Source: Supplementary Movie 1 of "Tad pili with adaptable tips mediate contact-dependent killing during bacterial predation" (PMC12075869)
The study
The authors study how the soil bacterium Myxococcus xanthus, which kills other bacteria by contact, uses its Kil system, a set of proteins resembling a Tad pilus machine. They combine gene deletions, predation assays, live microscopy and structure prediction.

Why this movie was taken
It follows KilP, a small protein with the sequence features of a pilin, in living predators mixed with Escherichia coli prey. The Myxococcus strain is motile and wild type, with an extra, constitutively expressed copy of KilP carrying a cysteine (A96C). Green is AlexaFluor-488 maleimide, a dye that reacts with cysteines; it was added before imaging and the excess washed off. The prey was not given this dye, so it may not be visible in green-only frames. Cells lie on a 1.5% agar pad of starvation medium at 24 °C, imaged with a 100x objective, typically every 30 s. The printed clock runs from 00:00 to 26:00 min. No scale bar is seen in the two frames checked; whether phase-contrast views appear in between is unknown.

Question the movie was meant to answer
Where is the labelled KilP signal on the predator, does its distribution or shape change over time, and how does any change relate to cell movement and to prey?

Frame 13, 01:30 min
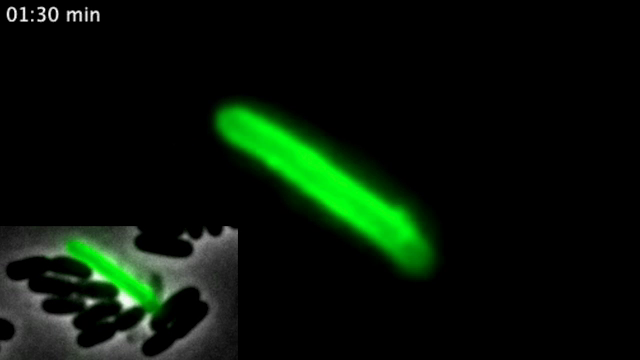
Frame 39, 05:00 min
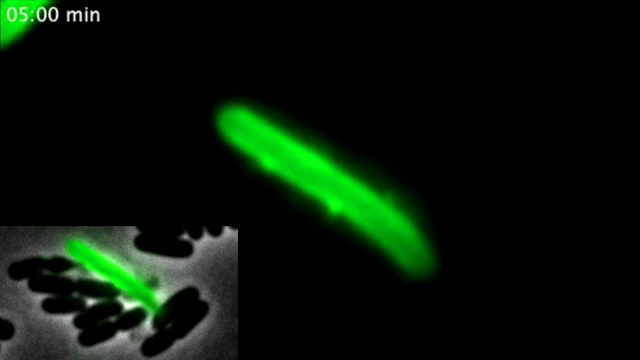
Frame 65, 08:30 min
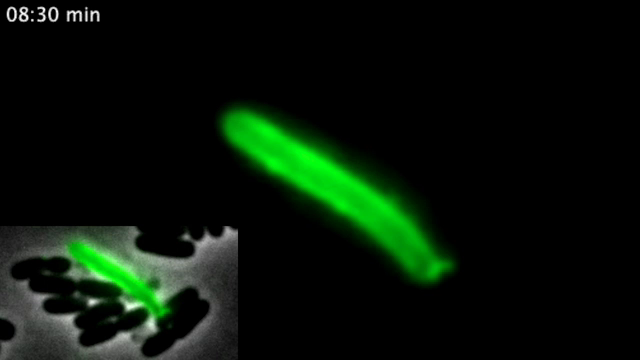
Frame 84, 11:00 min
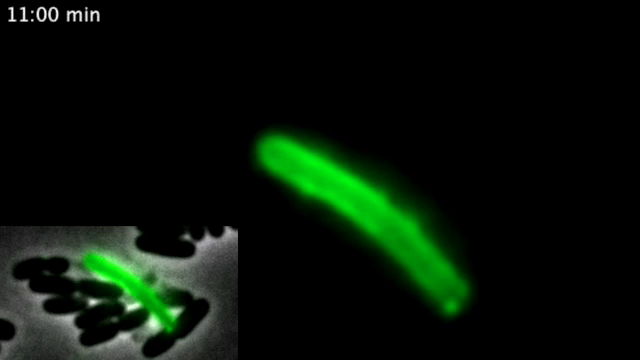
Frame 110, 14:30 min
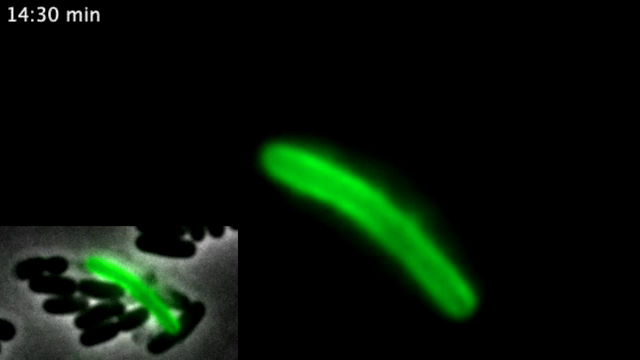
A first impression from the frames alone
Polar KilP focus sends out a short projection that shortens and disappears within about two minutes. Seen: a compact polar focus at 06:30, a thin projection over the prey at 07:30 to 08:00, a stub at 08:30, and only a focus beside the tip at 09:30. Because excess dye was removed, the projection must contain pre-labelled molecules. Inference: extension and withdrawal of a Tad-like KilP fibre. Known from other work: Tad pili in Caulobacter extend and retract. A membrane tube, vesicle chain or focus change could look similar. If it is a fibre, it is a dynamic structure aimed at prey in a killing machine.

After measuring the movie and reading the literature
Predator's killing fibre reaches prey, then shortens
In one predatory bacterium a labelled thread reached over a prey cell and shortened to nothing within two minutes; the paper reports this same event in this same movie as a pilus that extends and retracts.

Myxococcus xanthus kills other bacteria by contact. The question was whether a thin green projection at the front of one predator is a fibre that goes out towards prey and is withdrawn. Some tests that would settle it cannot be run here: there is no membrane dye, no cysteine-free control, no retraction block and no faster imaging, and this is the paper's only movie.

What is seen is one projection, in one cell, in one movie of 53 time points 30 s apart. A bright focus appears at the pole at 06:30. At 07:30 a projection reaches 23 pixels beyond the outline, about 0.4 of the apparent cell width; it then measures 11, 6.3 and 6.0 pixels and is gone at 09:30. The first two shortening steps hold in eight of eight analysis settings, the outer end draws inwards, and no bright fragment is left. The cell hardly moves or fades meanwhile. The projection lies over E. coli, and one prey at that pole pales from about 10:00.

Several results limit the reading. The projection is longest when first seen, so its growth was not watched. It barely shortens from 08:30 to 09:00, and in the last step the cell advances about 9 pixels and may cover the stub. The cell had been almost still since about 01:30, so the projection came later than the 0-3.5 minutes after pausing that the paper plots, if that was the same pause.

The reading as a KilP pilus rests mainly on the authors' genetics: no pili in 931 contacts without the KilF ATPase, in 1192 without Tips or in 1101 without KilK and KilO, all in non-motile strains. Those mutants build no pilus, so they do not test withdrawal. Retraction is therefore the likely cause of the shortening, but breakage or tilting is untested; so is whether this fibre killed the prey.

The finding is not new. The source text describes this very movie as foci followed by a pilus extending towards prey and retracting, and Fig. 1b shows it in stills. The reviewers discuss it, and whether the fibre enters prey stays open. Retracting Tad pili were already labelled this way in Caulobacter, and Kil clusters at prey contacts were published in 2021.

I had thought that two later bumps might mean repeated use of the fibre, but a similar bump at 02:30, without a visible fibre, passes the same measure in seven of eight settings. The observation is real, the reading sound, and both are the paper's own.

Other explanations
Membrane tube or vesicle chain: looks the same in one colour; not excluded by this movie; made unlikely by absence of projections in the kilF, no-Tip and kilKO strains. About 5%. Breakage or tilt out of focus: no detached fragment above grey level 8 in the field around the pole at 05:00-12:00 and none at gain 4, and the outer end draws inwards; a fragment below the display black level (background reads 0) or a tilt would be missed. About 20% for a main part in the shortening. Pole gliding over the stub: possible for the last step only, 09:00-09:30. Drift, bleaching, saturation or spliced frames: do not account for the main shortening; about 1%.

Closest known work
Nearest: PMC12075869, the source paper (opened, passages and figures): same movie, event and reading, so nothing is left as new in the main finding. PMC6581867 (opened, passages): Caulobacter Tad pili extend and retract, cysteine pilin with maleimide dye; differs in organism and role (surface attachment). PMC8460266 (opened, passages): NG-KilF, KilG-NG and NG-KilD clusters at Myxococcus prey contacts, then pause and lysis; the passages read show no labelled pilus. PMC11300603 and PMC12019362 (abstracts only): CpaF drives both extension and retraction in Caulobacter.

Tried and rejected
Held frames read as real steps; drift and bleaching as the cause of shortening; saturation hiding the shape; a bright detached fragment; threshold choice creating the projection (8 of 8 settings show it). Repeated firing was set aside because the bump measure also gives a similar signal at 02:30. A constant residue at x238 in a check is the edge of my window. The total signal in the pole box was not used, because the cell moves into the box. Length in micrometres was not measured: the movie has no scale bar.

